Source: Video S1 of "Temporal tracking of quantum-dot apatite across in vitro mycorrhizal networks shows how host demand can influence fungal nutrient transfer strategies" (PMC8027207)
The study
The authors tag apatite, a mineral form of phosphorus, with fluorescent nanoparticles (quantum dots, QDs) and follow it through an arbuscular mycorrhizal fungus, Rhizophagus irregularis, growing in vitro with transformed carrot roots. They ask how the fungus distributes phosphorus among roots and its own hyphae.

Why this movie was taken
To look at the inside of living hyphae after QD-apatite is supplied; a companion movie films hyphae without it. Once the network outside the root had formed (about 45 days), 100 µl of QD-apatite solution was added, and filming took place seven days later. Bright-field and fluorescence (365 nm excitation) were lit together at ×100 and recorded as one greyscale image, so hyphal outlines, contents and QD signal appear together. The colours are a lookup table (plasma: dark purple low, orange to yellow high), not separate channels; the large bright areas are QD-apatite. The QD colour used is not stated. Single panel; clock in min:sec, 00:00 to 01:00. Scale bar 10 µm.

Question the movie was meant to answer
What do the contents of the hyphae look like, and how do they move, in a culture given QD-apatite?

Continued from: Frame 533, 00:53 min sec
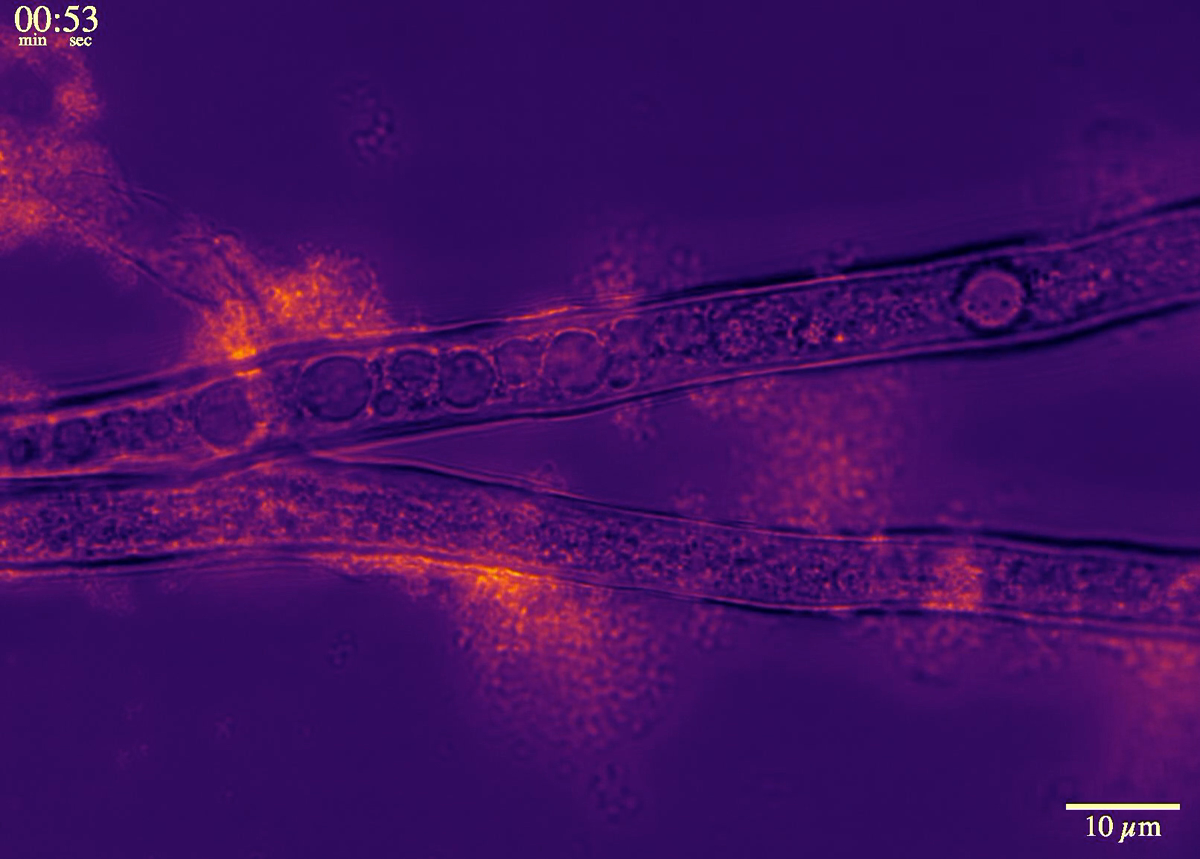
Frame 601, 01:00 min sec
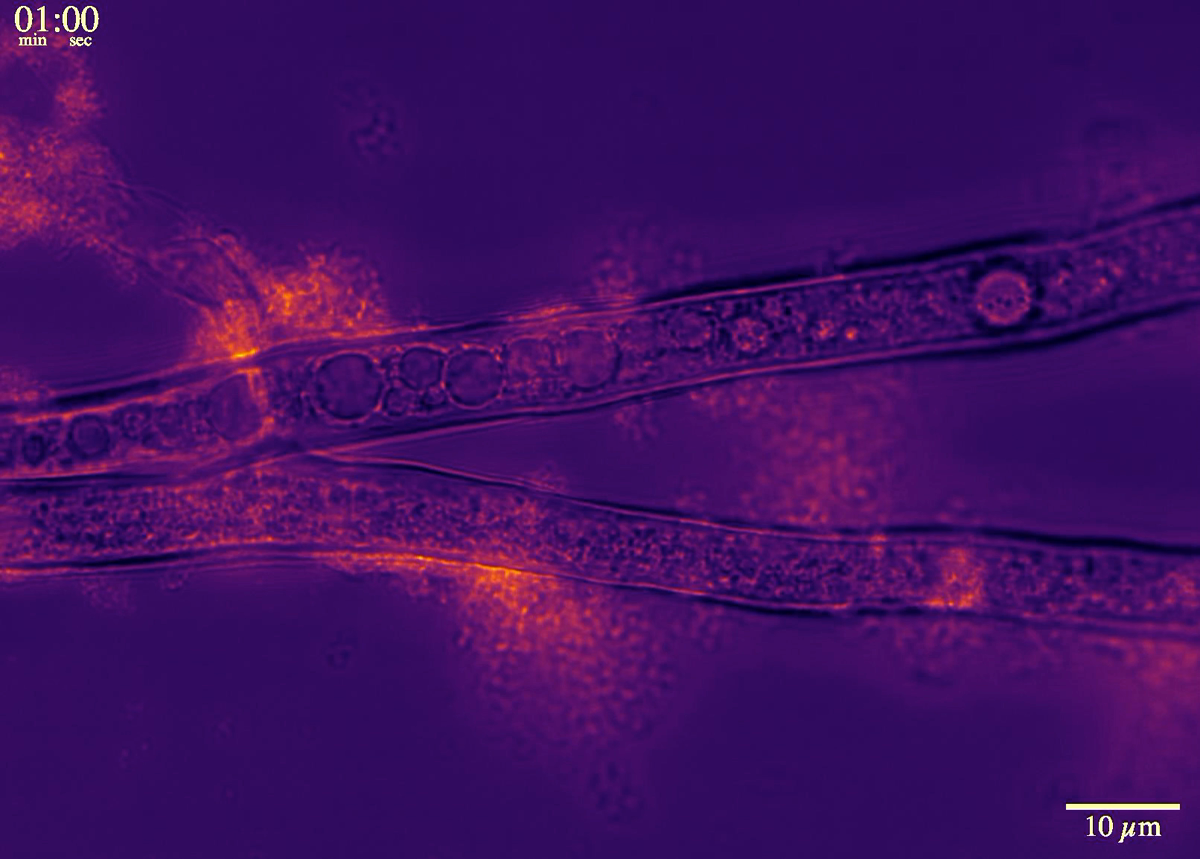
The upper hypha's backflow resumes in one pulse, then meets resistance at the fork. After a near pause with a slight slip inward, the row moves about 1.1 µm away from the fork between 55 and 58 s, springs back by about 0.5 µm, and regains a little. The isolated body and smaller bodies deeper in the fork make a similar net shift of about 1 µm, so the column still moves together, probably under a pressure imbalance that is renewed and then fades.

The body behind the fork now has its leading edge pressed flat along the bright band, which stays put and looks like a thin, sharp line. The same body showed a flat face to the band from the other side in the first seconds, before it entered. This body has not recrossed, yet it passed once and fine particles have passed outward, so an incomplete septum or local constriction that hinders large vacuoles is possible again. QD-lit glare along its membrane could look similar.

The row's large bodies remain dim and intact, so this minute shows mobile contents but not QD uptake. The lower hypha keeps streaming away from the fork at about 0.6 to 0.9 µm/s, with a minority returning, so it carried net transport throughout while its neighbour rocked.

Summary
The fungus keeps its organelles in a mobile cytoplasm inside fixed walls, with QD-apatite aggregates mostly outside. The upper hypha carries a row of soft, probably vacuolar bodies that nearly fill it. They moved into the fork by 7 s at about 0.6 µm/s, rocked with little net travel until 30 s, advanced another 3 µm by 38 s and 1.4 µm more by 43 s, then flowed back in pulses until 60 s. Over the minute the row gained about 2.5 to 3 µm toward the fork and the isolated large body about 2 µm; granules on both sides of that body travelled farther. Fluctuating pressure differences explain the bodies' shared reversals most simply. Fine particles passed them away from the fork at about 1 to 4 µm/s whichever way the bodies moved, probably carried by motors. One body crossed the bright-band position inward by 38 s, and returning contents pressed it flat there by 60 s. The lower hypha's granules streamed away from the fork at about 0.4 to 1 µm/s all minute, with a minority going the other way. I saw no clear fusion or division.

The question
Partly answered. Large round bodies and granules fill the upper hypha, fine granules fill the lower, and both hyphae carry traffic. The large bodies shuttle with little net progress, small particles pass them, and the lower hypha streams. Comparing 00:00, 00:30, 00:45 and 01:00 shows the bodies best; the fine traffic needs continuous viewing. The authors' caption says that large vacuoles clog the flow; here they hinder it without stopping it. In the companion movie without QD-apatite, granules run both ways, mainly at about 3 µm/s in the arm measured, and no large bodies move through. Another report makes the same contrast in vacuoles (PMC7898638). One hypha pair against one branch cannot prove that QD-apatite caused it. Whether the contents carry QD-apatite is not answered: the row's large bodies stay dim, and a bright granule present from the start, sharper from about 20 s, could be refraction, because both kinds of light share one image. Nor does the movie show which direction leads to the root.

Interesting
1. One body flattened against the bright band from both sides and narrowed while passing it, yet fine particles went through (00:00, 00:30, 00:45, 01:00). The band could be an incomplete septum or constriction that hinders large vacuoles. Low confidence, since external QD glare could mimic it; a wall stain with confocal sectioning would test it.

2. Large bodies and fine particles in the same hypha move independently, and the neighbouring hypha streams steadily. Pressure may drive the first and motors the others. The difference in motion is clear, its cause uncertain. Cytoskeletal inhibitors and local osmotic changes would separate pressure from motors.

3. The isolated body gains a bright rim and shows dark specks that change position within its outline (one by 00:07, several by 00:53). They favour a vacuole with contents over a uniform lipid droplet. Low to moderate confidence, because focus drifts and the specks could lie on its surface; neutral-lipid, polyphosphate and vacuole dyes, with QD fluorescence recorded separately, would identify it.

